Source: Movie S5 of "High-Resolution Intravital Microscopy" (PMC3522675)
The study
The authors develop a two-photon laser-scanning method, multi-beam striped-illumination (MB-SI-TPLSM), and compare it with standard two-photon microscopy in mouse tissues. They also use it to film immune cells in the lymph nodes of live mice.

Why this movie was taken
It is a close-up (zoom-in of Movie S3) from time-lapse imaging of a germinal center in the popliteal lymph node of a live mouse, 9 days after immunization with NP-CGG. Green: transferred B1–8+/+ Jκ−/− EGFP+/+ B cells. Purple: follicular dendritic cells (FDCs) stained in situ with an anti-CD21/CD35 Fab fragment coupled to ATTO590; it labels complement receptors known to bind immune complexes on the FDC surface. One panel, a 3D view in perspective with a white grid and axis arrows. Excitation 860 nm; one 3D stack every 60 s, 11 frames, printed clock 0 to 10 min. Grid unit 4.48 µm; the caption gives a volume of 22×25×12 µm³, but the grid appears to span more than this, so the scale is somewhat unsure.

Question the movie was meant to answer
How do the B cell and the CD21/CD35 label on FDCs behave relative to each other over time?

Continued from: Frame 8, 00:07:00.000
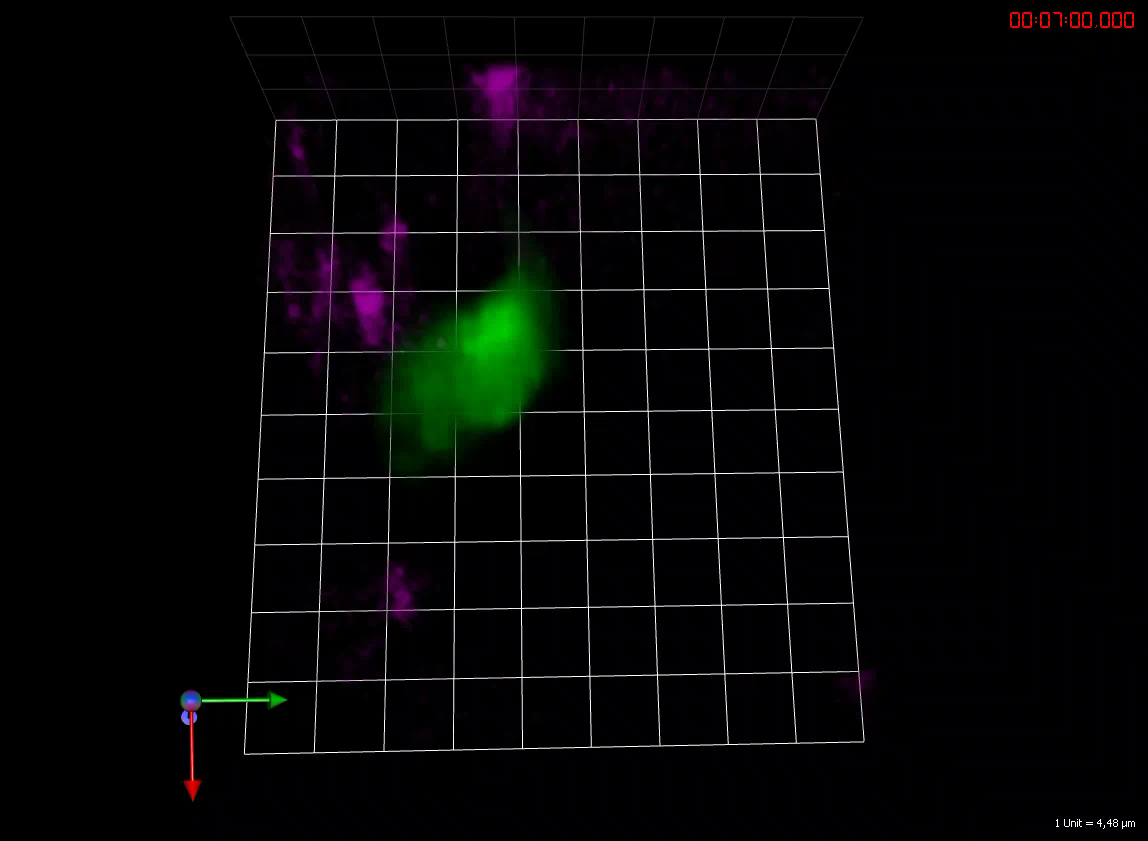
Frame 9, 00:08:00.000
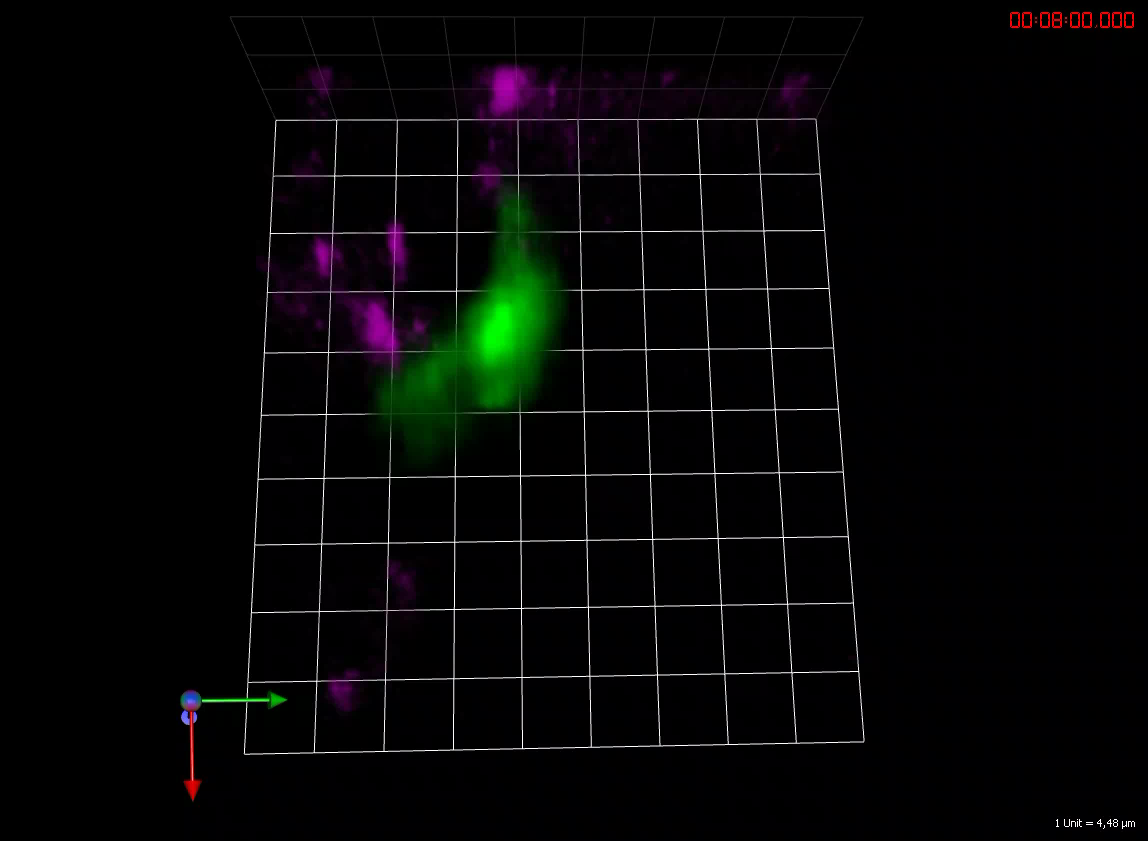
The B cell has re-extended the lobe it seemed to be abandoning, so it is stretched between two protrusions. The lobe's well-filled part advanced roughly 5 µm along the path of the faint wisp, passing the wisp's tip by 2–3 µm, while nearby FDC patches shifted about 1 µm the other way, so lateral drift cannot explain it. My reading that the cell was giving up the lobe was premature: this was a pause. The wisp may have been a thin remnant that actin refilled. The lobe gained EGFP while the bulge lost it and thinned to a dim arm, and the cell's total changed little, as expected if cytoplasm moved between fronts; part of the lobe could also have swung out of the imaged depth and back. The hollow between lobe and bulge reopened, and the brightest part of the body moved by only about 1 µm, so this is still probing rather than travel.

Both arms now approach CD21/CD35 label. The lobe tip borders a newly visible patch, and the flank strand has come up to the bulge, so the FDC process contributes to this approach. The pale spot on the flank is gone; a labelled speck now lies just outside the cell, favoring passing overlap over capture. A very faint speck on the lobe's shaft lies within about 1 µm of where one sat two minutes ago, when the lobe last covered that place, which hints at a fixed FDC process beneath or above it.

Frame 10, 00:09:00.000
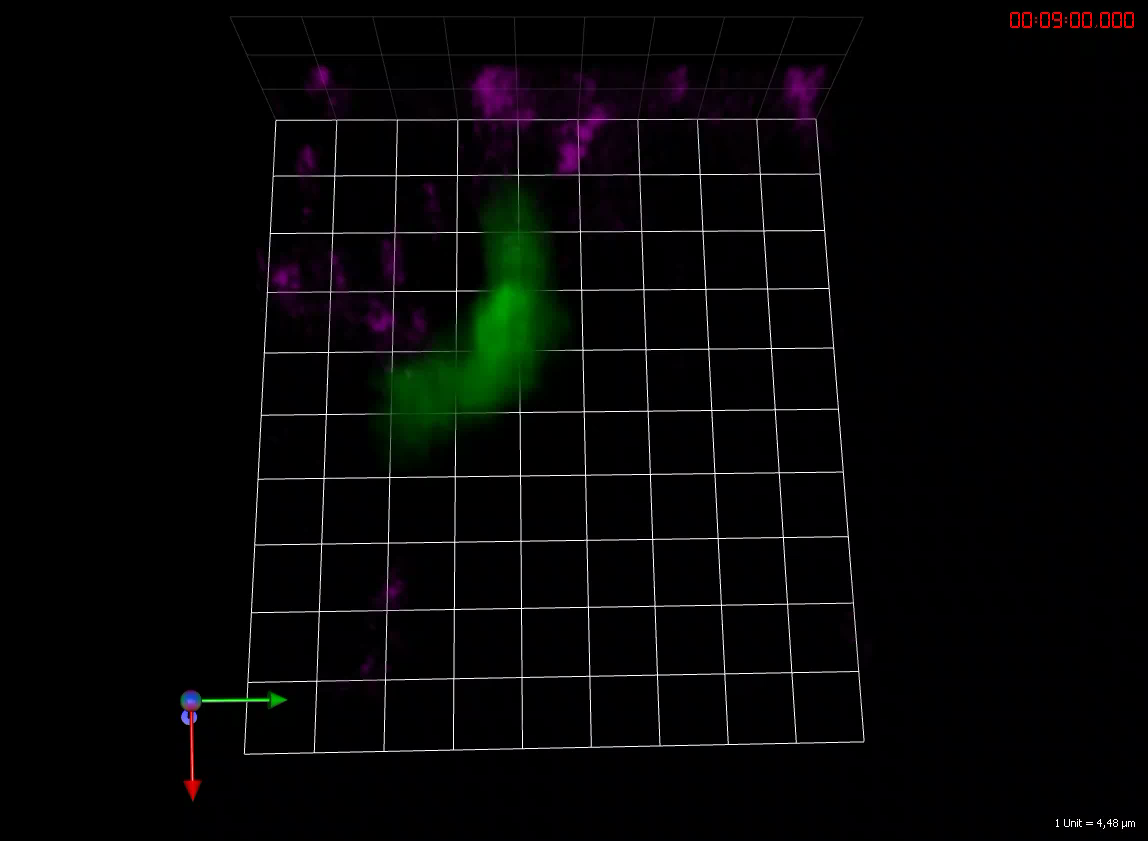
The B cell holds its two protrusions and now forms one continuous bent cell, but its body is fading more than it is feeding them. The lobe's tip stayed in place while its shaft widened from about 3 to 4–5 µm, and the hollow at the base of the flank arm filled in. A little cytoplasm may have entered the shaft, perhaps pushed by myosin contraction. Most of the dimming needs another cause: the body lost over a third of its EGFP signal, the lobe gained only about a tenth of its own, and the arm dimmed too, so the cell's total fell by roughly a quarter. Probably part of the cell has moved out of the imaged depth, which would also alter its apparent shape. The brightest region moved less than about 1 µm, and the cell has not committed to either direction.

Neither approach to FDC label held. The patch at the lobe tip vanished, while another brightened a few micrometers beyond it and to one side. The flank strand dimmed and lost its near end, reopening a gap of 2–3 µm to the bright label. A faint pale speck now sits on the arm's edge, about 1 µm from where that strand had met it. A captured fragment is possible, but residual FDC process or noise would look the same.

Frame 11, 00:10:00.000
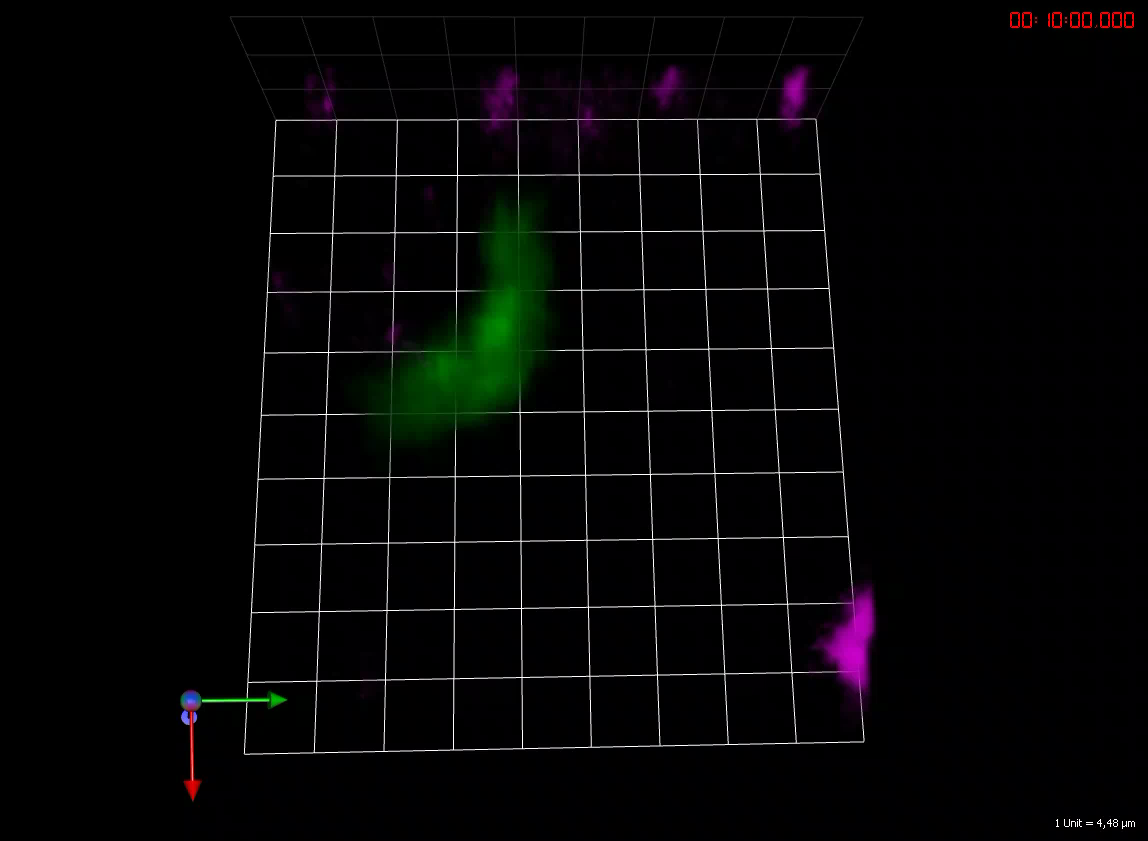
The B cell stays anchored between its two protrusions, with only a small shift in balance toward the flank arm. The arm's dim edge reached 1–2 µm further out while its brighter part did not advance and its lower margin drew in. The hollow at its base filled, and a second EGFP bright spot appeared there as the core shrank. The arm kept its EGFP signal while body and lobe each lost about a fifth, so some cytoplasm may have moved armward, but the cell's total fell again and loss of depth remains the larger effect. The lobe's tip split into two short points without advancing. The arm may still be driven by actin, though the faint edge alone is weak evidence.

The flank FDC label has mostly faded to one compact spot 1–2 µm from the arm. The pale speck on the arm's edge is gone, and a faint smear now lies between cell and spot, weakening the captured-fragment idea. A large CD21/CD35-bright mass appeared roughly 30 µm away, cut off by the volume's edge; it is probably an FDC portion or a labelled cell entering view.

Over ten minutes, this B cell repeatedly probed near FDC label, with no sustained contact or convincing transfer resolved.

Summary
In a germinal center, FDCs display antigen on CD21/CD35-bearing processes, and B cells crawl over them sampling it, as known from other work (PMC3448061). Here one EGFP+ B cell changed shape repeatedly beside patchy FDC label while its brightest region shifted only about 4 µm in ten minutes. It began compact (0 min), then stretched to roughly 20 µm, its blunt end reaching an FDC deposit while a thin process emerged opposite (3 min). It withdrew from the deposit and built that process into a lobe (4–5 min). From 5–6 min a second protrusion spread toward the flank FDC strand. The lobe shrank (6–7 min), re-extended by about 5 µm (8 min), and left the cell bent between two arms (8–10 min). EGFP moved between lobe and flank arm at 6–8 min with the total nearly constant, which fits cytoplasm flowing between competing fronts. Actin and myosin probably drive this, though neither was imaged. At 5–6 min and after 8 min the total fell, so dimming there mostly reflects the cell leaving the imaged depth. FDC label stayed patchy and fluctuated in brightness, while the flank strand kept roughly the same place whenever visible.

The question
The movie answers partly. The B cell repeatedly came close to CD21/CD35 label, and its ends moved independently of the deposits: it met a strand at 1 min, reached a deposit at 3 min, and approached the flank strand at 6 and 8 min. Each approach loosened or faded by the next frame or two. Pale specks on the cell at 5–7 and 9 min did not clearly travel with it, and by 10 min none was convincing; those on the lobe at 5–6 min bordered label outside the cell, and a faint one at 8 min lay near the same place, favoring overlapping FDC processes. I therefore see brief proximity without proven transfer. A companion close-up (Movie S4) shows another B cell staying beside an FDC cluster for about 15 minutes, so brief approaches are not the rule for every cell. Projection, one-minute sampling and changing depth leave membrane contact and uptake unresolved. Receptor label is only an indirect sign of antigen, and mouse B cells carry CD21/CD35 themselves (PMC8072117), so label on a B cell would not by itself prove capture.

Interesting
First, the cell kept two arms for minutes with its core nearly fixed (8–10 min). Competing fronts could let one B cell sample two sites before committing. The bent shape is clear within the imaged depth, but part of the cell may lie outside it, and the cause is not known. Deeper, faster imaging with an F-actin reporter, plus myosin inhibition, would test it.

Second, the bend's concave side faces the flank FDC strand (8–10 min). The cell may be curving around FDC processes or an unlabelled neighbour. Confidence is low with one cell. Labelling whole FDC membranes and all neighbours, then comparing curvature with their positions in many cells, would help.

Third, FDC patches brightened and faded across minutes, and the cell's EGFP signal fell by about two thirds from its 1 min peak. The wider view (Movie S3) favors a depth shift: many cells dimmed together and this one was almost gone by 13 min, while others brightened over the same minutes, which bleaching alone cannot do. Active descent of the cell or some bleaching may add to it. A deeper stack with a fixed tissue reference would separate tissue drift from migration in depth.

